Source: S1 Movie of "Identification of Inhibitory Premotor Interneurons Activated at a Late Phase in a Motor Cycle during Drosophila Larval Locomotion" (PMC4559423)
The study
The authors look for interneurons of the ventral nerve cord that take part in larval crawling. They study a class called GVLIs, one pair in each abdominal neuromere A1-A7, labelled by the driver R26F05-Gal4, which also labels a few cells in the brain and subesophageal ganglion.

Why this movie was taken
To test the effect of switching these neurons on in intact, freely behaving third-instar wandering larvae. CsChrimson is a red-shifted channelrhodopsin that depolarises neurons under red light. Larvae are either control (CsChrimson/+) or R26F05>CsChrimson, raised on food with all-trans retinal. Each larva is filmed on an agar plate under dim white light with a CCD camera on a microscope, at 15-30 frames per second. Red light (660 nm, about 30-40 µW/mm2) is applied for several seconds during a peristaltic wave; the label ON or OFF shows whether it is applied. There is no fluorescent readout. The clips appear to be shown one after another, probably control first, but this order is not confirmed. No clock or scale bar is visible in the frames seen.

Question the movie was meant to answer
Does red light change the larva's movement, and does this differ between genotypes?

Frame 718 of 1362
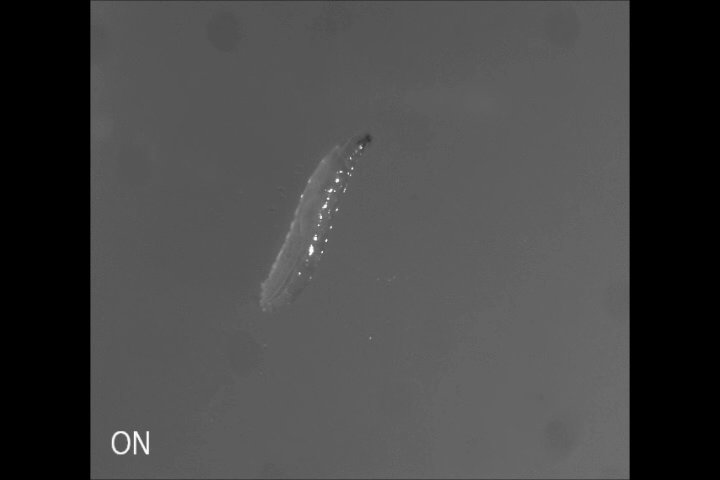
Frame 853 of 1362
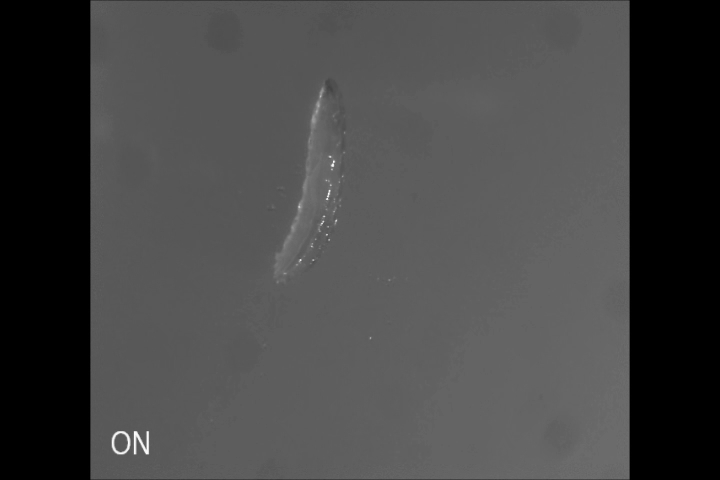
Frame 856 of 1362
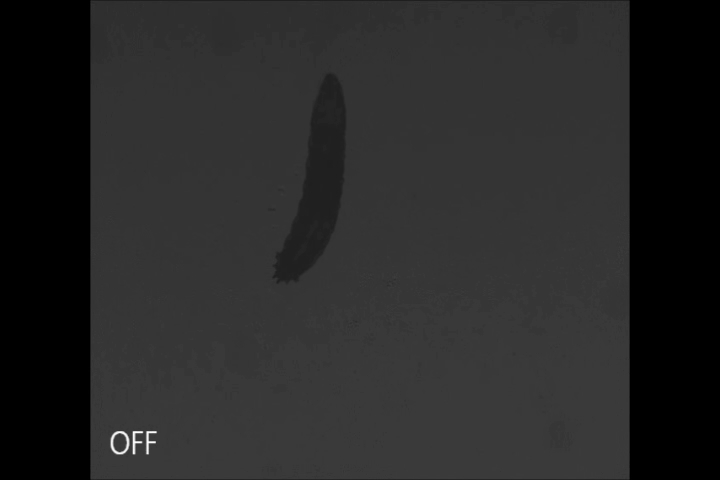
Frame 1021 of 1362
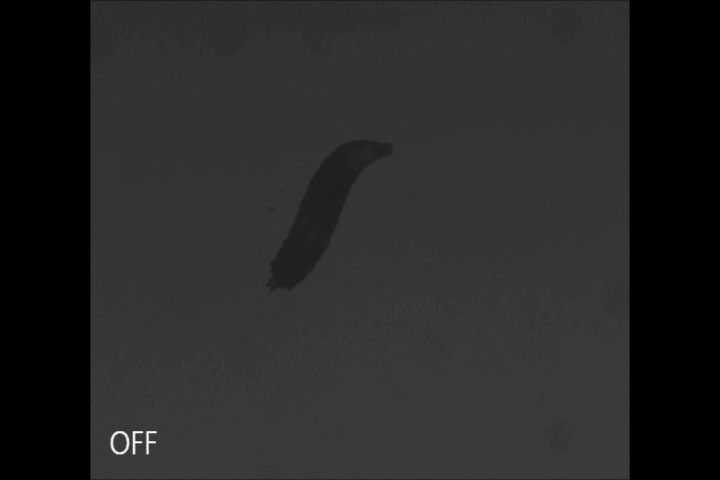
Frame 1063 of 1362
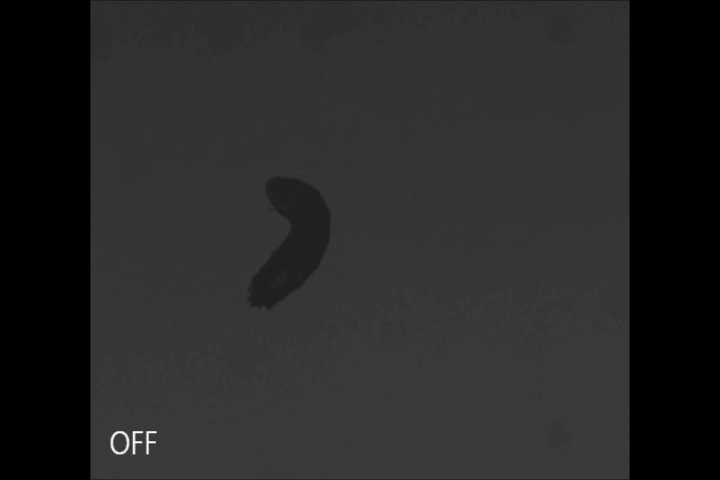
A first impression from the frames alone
Forward waves restart while the light is still ON, without visible slowing. In both stimulations the abdomen stalls, then the tail steps and a wave reaches the front before the light goes off. The escaped waves take about 25 frames to cross the body, close to the control's roughly 30. A uniform, persistent motor block would slow or shrink these waves. The sequence looks more like a failure to continue or start a wave, after which a started wave runs normally. This is an inference: decline in channel current, GVLI spike adaptation, transmitter depression and circuit compensation all fit.

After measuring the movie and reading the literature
Stalled larva crawls again while light stays on
In one fly larva, red light on a set of nerve-cord cells froze crawling twice, and both times crawling began again before the light went off, which the authors already report in the movie legend and put down to adaptation of the light-gated channel.

The tests that would settle the cause, recordings of channel current, GVLIs and motor neurons, cannot be run on this movie. What can be seen is this. In one R26F05>CsChrimson larva, red light is followed by a stall of the rear body in 2 of 2 stimulations; the control larva keeps moving in 2 of 2. In both stimulations the tail steps forward again with the light still ON, at about frames 820-829 and 1324-1333, and a wave runs forward. The stalls last about 100 and 51 frames.

The claim of no slowing must be narrowed to one wave. The second returning wave takes 24 frames from 10% to 85% of the body, against 27 and 24 in the control under light and 24 for the only measurable dark wave of the same larva. The first also gives 24, but its front is at its fastest in the last ON frame and is still moving after OFF, so its end is not clean. Step sizes are not smaller than control in either. The stall is also not of the whole body: in the first stimulation the front creeps 6-10 pixels forward before the head retracts and swings.

The interpretation cannot be decided. A normal wave after a stall is what fading drive predicts, whether the block acted on motor neurons or on starting a wave. Fading drive is my leading reading, but the twofold difference in restart time and the lack of recordings count against certainty. Natural pausing is a real rival for when the stall ends: this larva goes about 160 frames in the dark without a forward tail step, longer than either stall.

The escape is absent in the two other movies. There a scanned blue spot on a dissected larva holds the contraction through the rest of the ON period and about 100 frames longer. Preparation, speed and light differ, so this limits the claim rather than refuting it.

The source paper already reports the main point. The legend of this movie says the larva resumed crawling despite continuing light, probably by CsChrimson adaptation. Fig 4A,B counts disruption only, and Fig 4F shows lower stride speed with heat activation of the same driver, against a general rule of no slowing. Larvae resuming under continuous eNpHR light were described before, and waves sometimes resuming in lit segments with GDL activation later.

What remains is a small measurement from one larva: returning waves start at the tail (2 of 2), have near-normal steps (2 of 2), and in the one cleanly timed case run at normal speed. It is a sound detail for planning an experiment, not a finding.

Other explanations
(1) A gate: sustained drive raises the threshold for continuing or starting a wave, and a started wave runs normally; about 13%. For: restart at the tail 2 of 2; near-normal size 2 of 2. Against: normal speed is clean in 1 of 2 only; fading drive predicts the same. Untested. 
(2) Depression of GVLI transmitter output, or compensation by excitatory premotor cells; about 12%. Fits, untested. 
(3) Natural pausing sets when the stall ends; about 13%. For: the same larva goes about 160 frames in the dark (856-1020) with no forward tail step while casting its head, longer than both stalls; restart times are variable; head movement occurs during the first stall. Against: both stalls begin at light on; the paper has 12 of 13 larvae disrupted against 0 of 10 effector controls. That count concerns the onset, not the end. 
(4) Splice, wrong label or tracking error; under 2%: brightness changes with the label and steps are visible by eye.

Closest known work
PMC4559423 (source, opened), nearest of all: same recovery in the same movie and the adaptation explanation. Left as new: only the timing, step size and tail origin of two returning waves. 
PMC3247229 (Inada 2011, opened): eNpHR larvae stop, then resume 'after several tens of seconds even in the presence of the light', ascribed to eNpHR inactivation; after short inhibition waves resume from the halted segment, less often the longer the inhibition. Differs: motor neurons silenced; halted-point restart is at light OFF. 
PMC4829418 (Fushiki 2016, opened): activating GDL inhibitory interneurons stops larvae; with local light 'the wave sometimes resumed at the illuminated segments'. Differs: neuron, opsin, local light. 
PMC6944482 (opened): new ChR variants, Chrimson among those tested, described as less desensitising than ChR2. PMC7170653 (opened): passages read do not quantify CsChrimson decline. PMC6805931 (opened): nothing matching. PMC10409504 (abstract only): crawling frequency is mostly set by the interval between waves.

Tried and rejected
Silhouette segmentation in light-ON frames (failed on the second Gal4 clip), replaced by optical flow. Line fit for the first Gal4 wave (head movement). Dark-wave transit: only 1 of 2 usable in each larva; an earlier by-eye value of 31 frames withdrawn. Falling step size along the body as a sign of residual inhibition: control falls similarly. Early second tail movement as rebound: one event, cut off. Seconds: frame rate is given only as 15-30 fps, and comparison with control assumes equal rates.

